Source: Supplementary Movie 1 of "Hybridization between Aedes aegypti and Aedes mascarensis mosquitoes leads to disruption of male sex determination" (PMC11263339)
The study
The authors cross Ae. aegypti females with Ae. mascarensis males, then backcross the F1 males to Ae. aegypti females. Some male progeny of this backcross have abnormal bodies as pupae and adults. The authors describe their external and internal anatomy and examine their gene expression.

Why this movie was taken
It is part of the description of the internal reproductive organs of abnormal adult males. It shows the reproductive organ of one such male, dissected, placed on a slide in PBS under a coverslip, with excess liquid drawn off. It is a single phase contrast view with no fluorescent marker or stain mentioned, so colours and brightness do not report any molecule. Which Ae. aegypti strain (Uganda or RED) was used for this animal is not stated. Frame interval and duration are not given. The scale bar printed in the frames reads 200 pixel; its size in µm is not given for the movie.

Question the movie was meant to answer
What tissues and germ cells are present in the reproductive organ of an abnormal male, what state are they in, and does anything in them move?

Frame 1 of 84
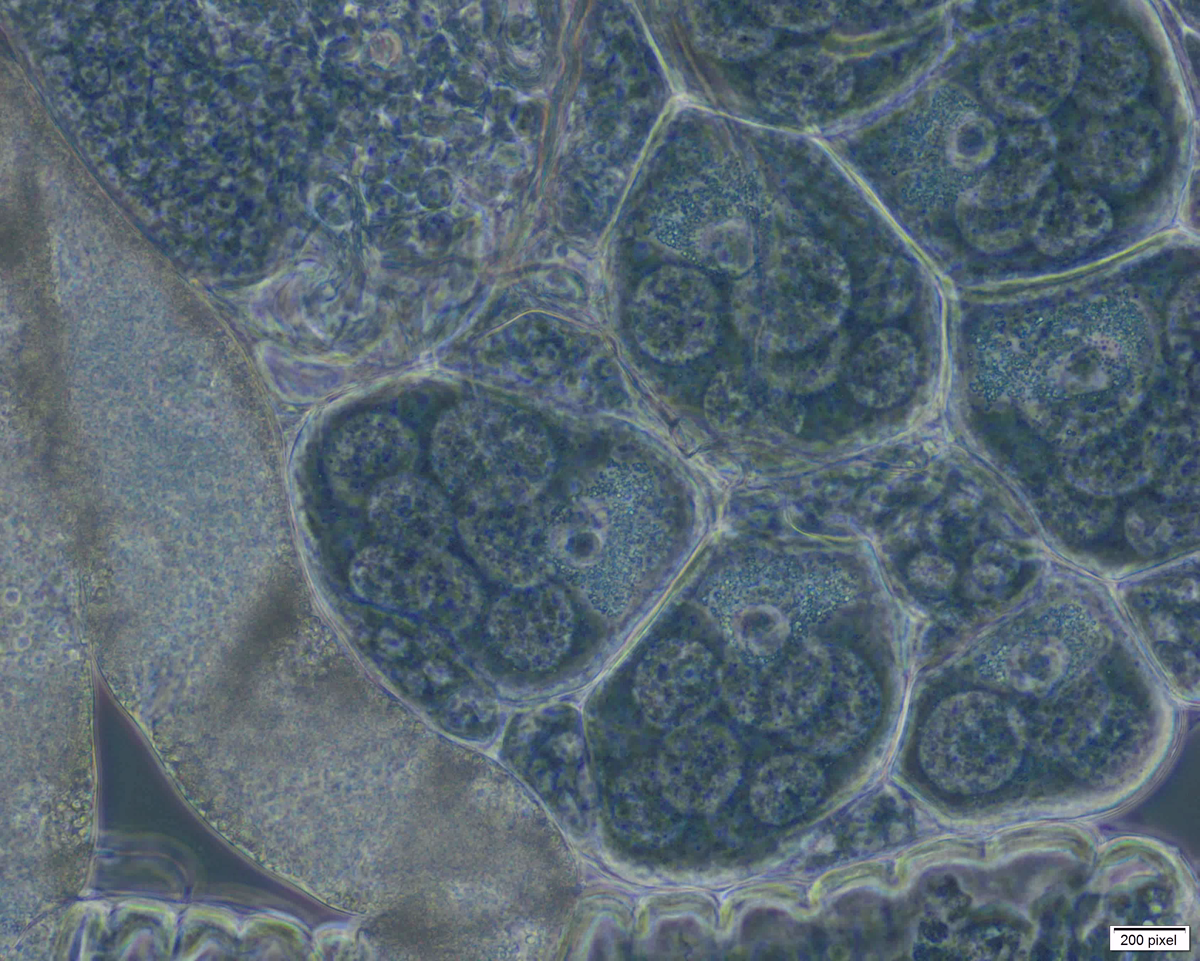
The reproductive organ of this genetically male backcross animal contains what look like ovarian follicles beside probable male tissue, so its gonad appears to be intersex. In a normal mosquito testis, germ cells divide in synchrony inside cysts, pass through meiosis and elongate into sperm. In a mosquito ovary, each follicle instead holds one oocyte and seven nurse cells, whose polyploid nuclei supply RNA and protein, all wrapped in follicle epithelium.

The polygonal compartments fit the ovarian plan: each packs several large, round, mottled bodies, probably nurse cell nuclei, against one granule-filled oocyte with a ring-like nucleus. The granules are probably lipid droplets or early yolk. The oocytes still fill only a small part of each follicle, suggesting a stage before bulk yolk uptake. Smaller cell clusters wedged between them may be secondary follicles or germaria.

The adjoining lobe is different: it is crowded with small round cells, probably spermatogenic, and holds fibres that could be sperm tails or merely sheath and muscle. They swirl around a small bright spot at its base, and fine concentric fibres also wrap a rounded cell against the fibrous sheath at its inner edge, well away from that base. The granular lobes alongside resemble male accessory gland full of secretion, but this is a guess; the scalloped tissue remains unidentified.

One frame cannot show motility, so the test is whether those fibres beat by themselves, as live sperm would, or drift passively.

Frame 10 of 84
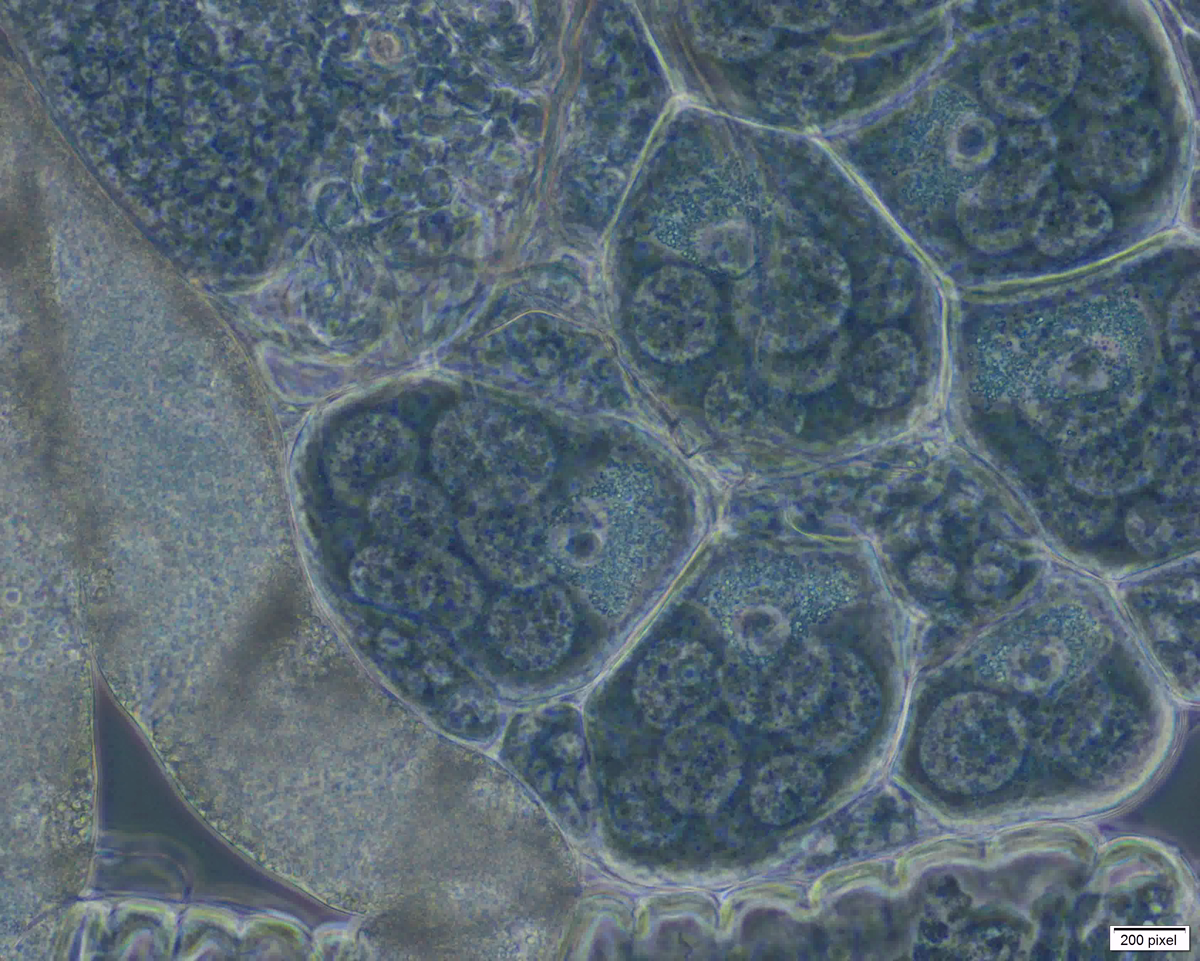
The fibres of the presumed testicular lobe move in at least two places, which supports the idea that they are live sperm with working tails. At the base, dark strands threading between the round cells shift and fan out over the coil, which keeps its small bright centre. Against the sheath at the inner edge, the concentric fibres around the rounded cell sweep into new arcs, the cell itself changes outline and the bright gaps around it redraw; this site changes even more than the coil. The loop over the small neighbouring follicle also reshapes. The adjoining follicle walls hold their place, so drift of the whole preparation cannot explain this. Sheath muscle or local liquid flow remains possible, and no single tail can be followed through a beat.

If they are sperm, some male germ cells have built flagella in which dynein motors slide microtubules using ATP. That would mean spermatid elongation proceeded at least that far, but motility alone does not show normal meiosis or fertility.

The oocytes, nurse cells and gland-like lobes do not visibly change. Follicle growth takes hours to days, so their stillness says nothing about whether they are healthy.

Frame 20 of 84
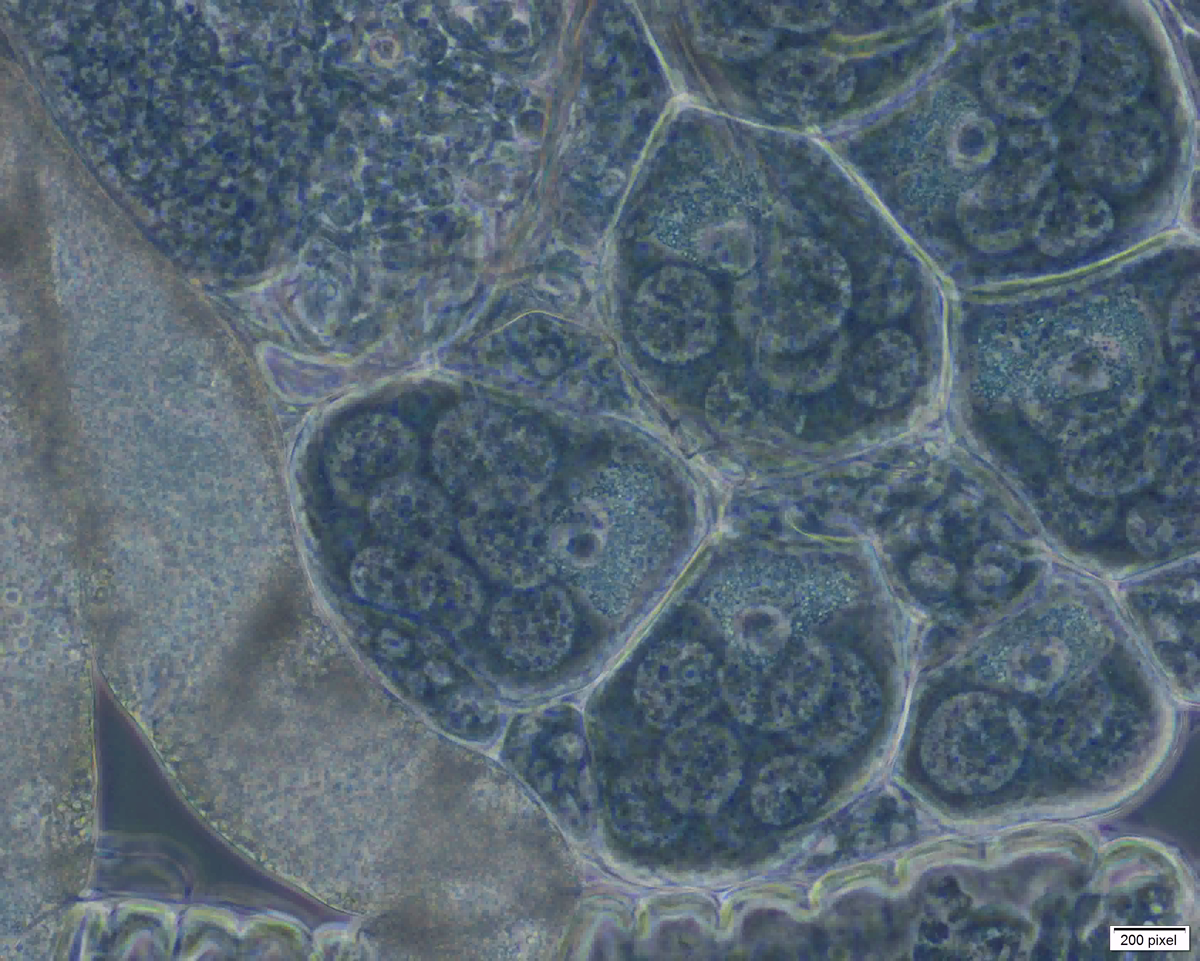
The fibres keep moving in the basal coil, at the inner edge and over the small follicle, which strengthens the case for live sperm. The coil changes shape around a bright centre that stays where it was, without the steady one-way displacement that liquid flow would give. At the inner edge, the arcs below the rounded cell break up and reform and the surrounding gaps shift, so tails probably work deep in the presumed testicular lobe as well as at its base. The round cells between these sites distort too, probably because tails push past them, while the densely packed cells toward the outer wall stay largely in place.

The curved strands over the small neighbouring follicle change from a broad arch to a tighter loop. These may be tails beyond the main bundle, though a twitch of sheath muscle could do the same. Against that, the thin line just beneath them, possibly a tracheole, and the adjacent follicle walls hold still.

The tails therefore seem to writhe in confined spaces rather than swim away, as would be expected if they are crowded or still held in bundles. The follicles and gland-like lobes do not visibly change.

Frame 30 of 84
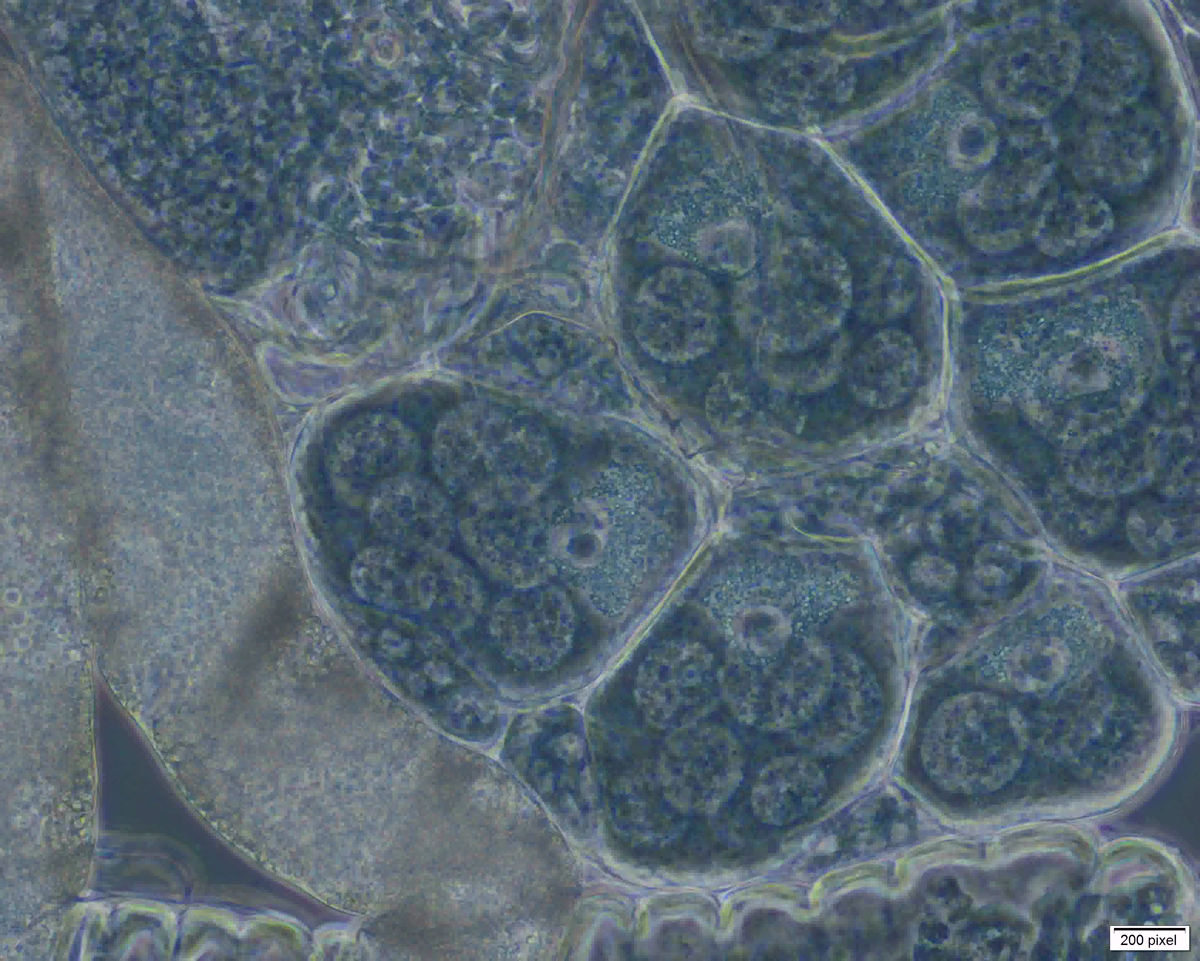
The sperm-like tails keep bending at the base of the presumed testicular lobe and against the sheath at its inner edge, so motility is not limited to one pocket. The basal coil reshapes without leaving its place, with nested loops around the same bright centre, as expected if long flagella wind around one another in a confined space. At the inner edge, fibres again form arcs beneath a rounded cell, but in a new arrangement. The strands over the small neighbouring follicle reopen from a tight loop into a broader arch. This reversal fits repeated active bending better than one-way flow, although sheath muscle could also contract and relax.

The loosely packed round cells shift, and the ring-like cell just above the coil is reduced to a bright crescent while the neighbouring follicles stay sharp. Tails threaded between these cells are probably jostling them or moving them out of focus; the cells need not be motile themselves. The densest mass beside the outer wall holds its place.

The oocytes, nurse cells and gland-like lobes do not visibly change.

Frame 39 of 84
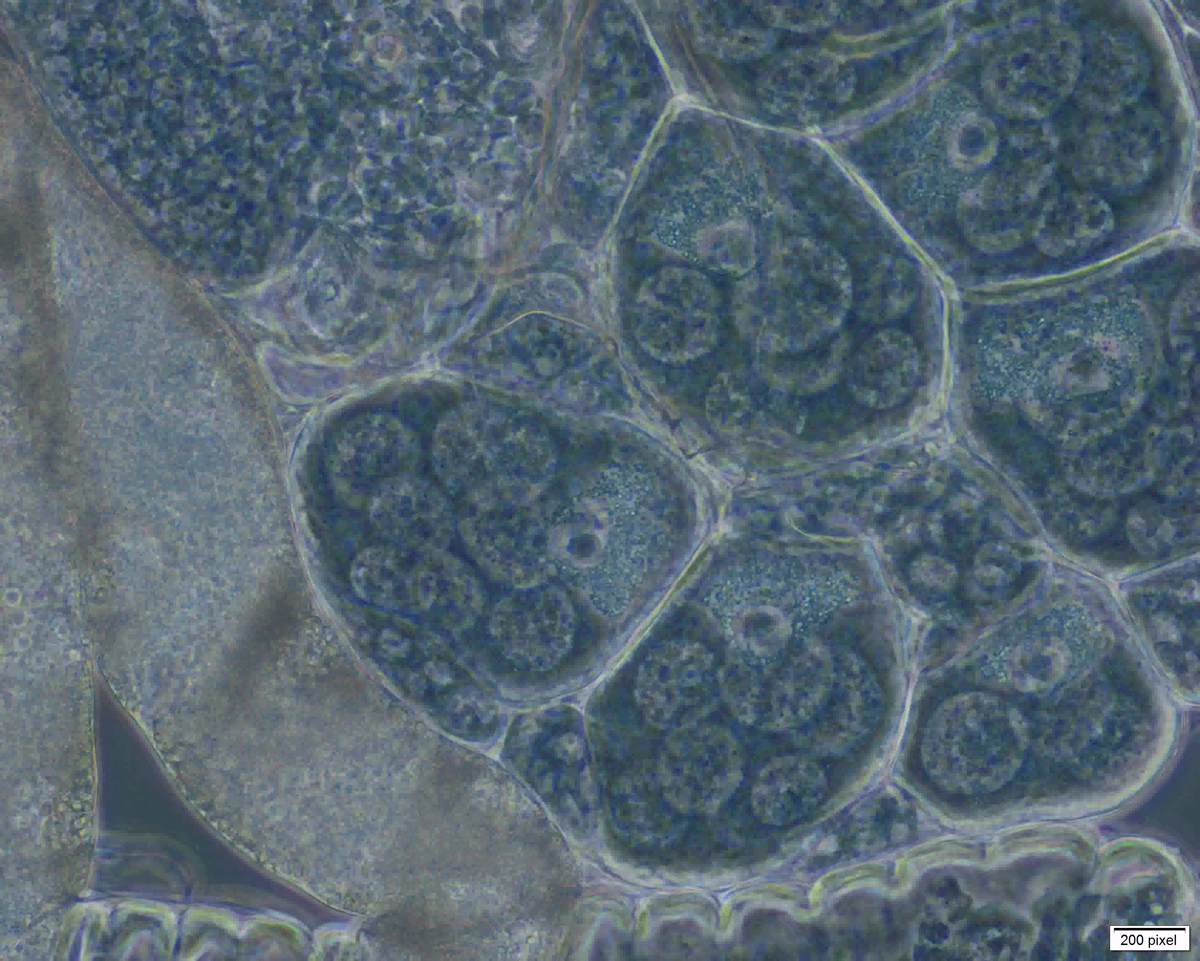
The sperm-like tails are still active in all three moving places. In the basal coil, the rings shift around a bright centre that remains visible; they look softer by frame 39, but video compression blurs moving tissue here, so this is not evidence that the coil has relaxed. At the inner edge the arcs beneath the rounded cell are replaced by a pale patch and newly placed gaps. The strands over the small follicle still form an arch, with only modest reshaping. The loosely packed round cells keep shifting, while those against the outer wall largely hold their positions.

In normal Aedes aegypti testes, younger round cells lie anteriorly and older, elongated cells posteriorly, and the goblet of the deferent duct at the base holds sperm and cytoplasmic bodies (PMC12217529). The basal coil could be sperm in such a goblet. The moving fibres at the inner edge show that any such order is incomplete here, or distorted by the preparation, and no outlet is visible.

Movement that persists in PBS suggests that the tails still have ATP, probably from their own mitochondria and stored fuel. The follicles and gland-like lobes do not visibly change.

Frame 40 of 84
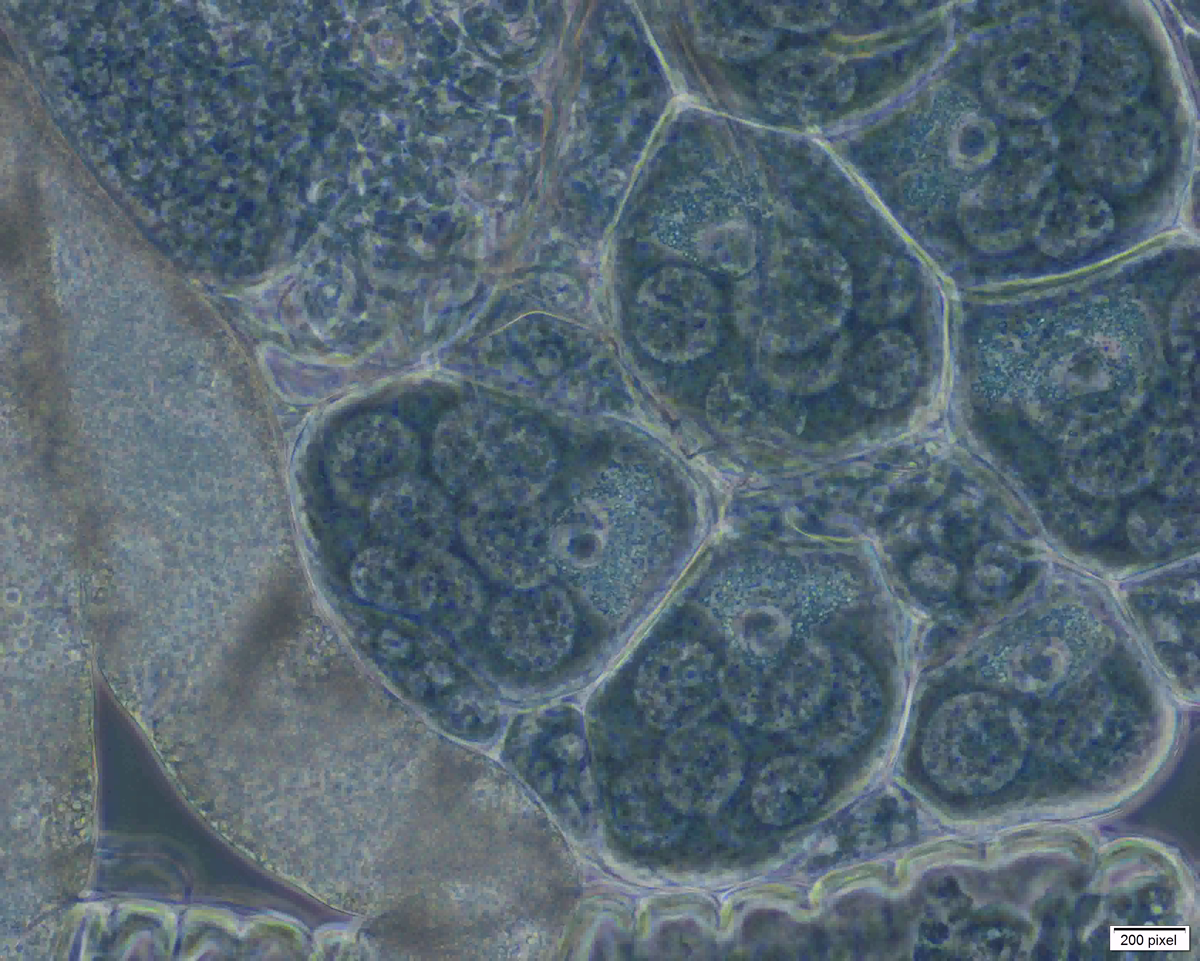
The sperm-like tails have moved again, but this change cannot be timed to one frame step: the video refreshes the whole picture here, including motionless follicles, so movement held back by compression appears together. The rings in the basal pocket look crisper around a bright centre that was already there. The coil is therefore better read as tails winding around a fixed axis or body than as one that dissolves and forms anew. At the inner edge of the lobe, curved strands now pass beside and below rounded cells and the pale gaps are rearranged.

The broad arch over the small neighbouring follicle becomes a smaller, mottled loop, while the thin line beneath it and the follicle walls stay fixed. Such local rearrangement fits flagella bending under their own dynein motors better than flow or drift, although a sheath muscle twitch cannot be excluded for the arch.

No beat or frequency can be given, because the frame interval is unknown and the recorded steps are uneven. The round cells beside the coil shift slightly; the oocytes and nurse cells do not visibly change.

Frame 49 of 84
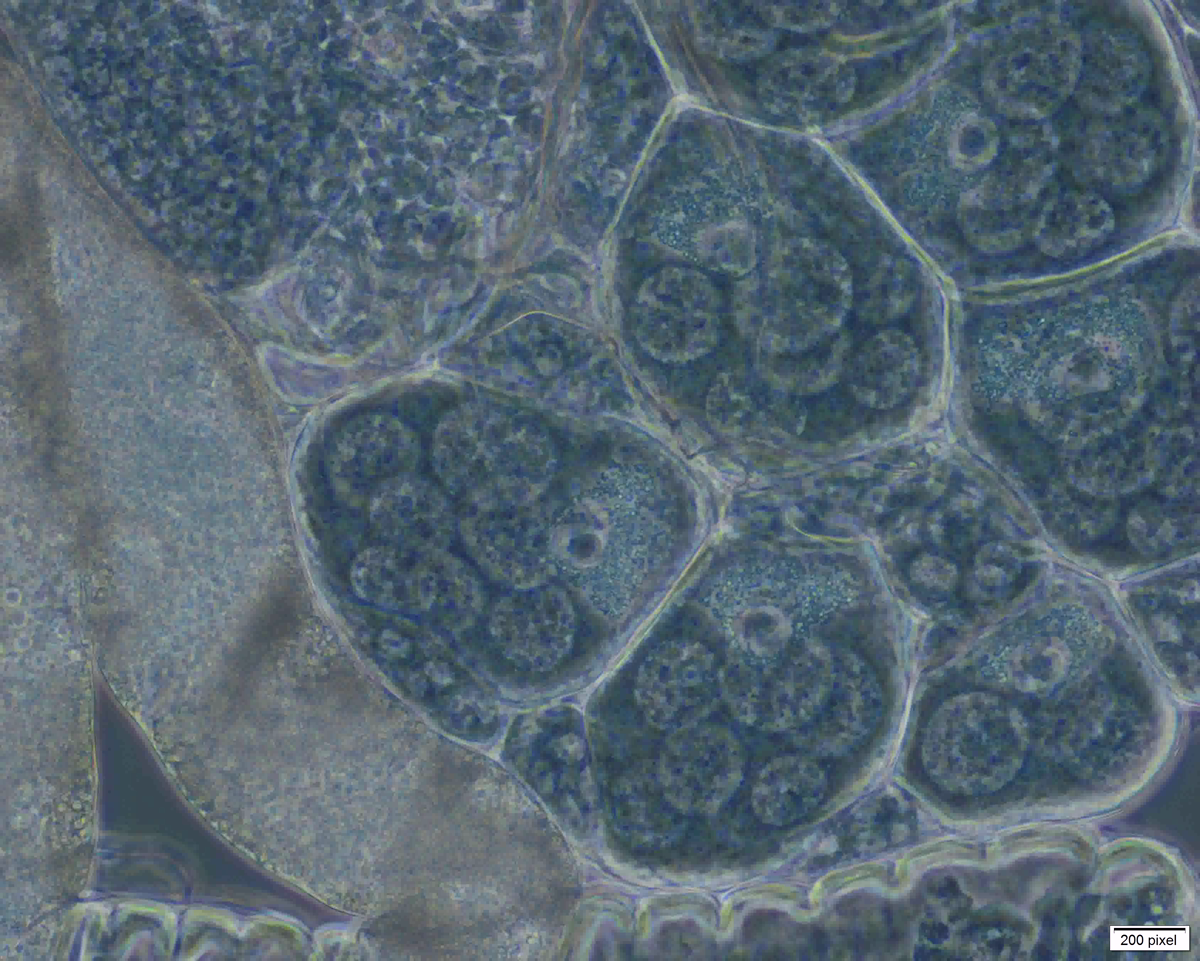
The sperm-like tails keep writhing without getting anywhere. In the basal pocket the rings become more angular and the strands beside them shift, but the bright centre stays in place. At the inner edge the rearrangement is stronger: the curved strands and rounded outlines present at frame 40 give way to flatter bands, so the lobe has at least two active sites. The mottled loop over the small follicle redraws as a smoother arch. No tail is seen to leave, so bending is probably being spent against neighbouring tails, round cells and the lobe wall rather than producing forward swimming.

What keeps them active is not shown. In Culex mosquitoes, male accessory gland secretion is reported to activate sperm motility, so secretion released during dissection could contribute here. That is a guess: the granular lobes are not certainly accessory gland, and they do not visibly empty.

The oocytes, nurse cells and their follicle walls do not visibly change, which again limits the motion to the sperm-like fibres and the cells they touch.

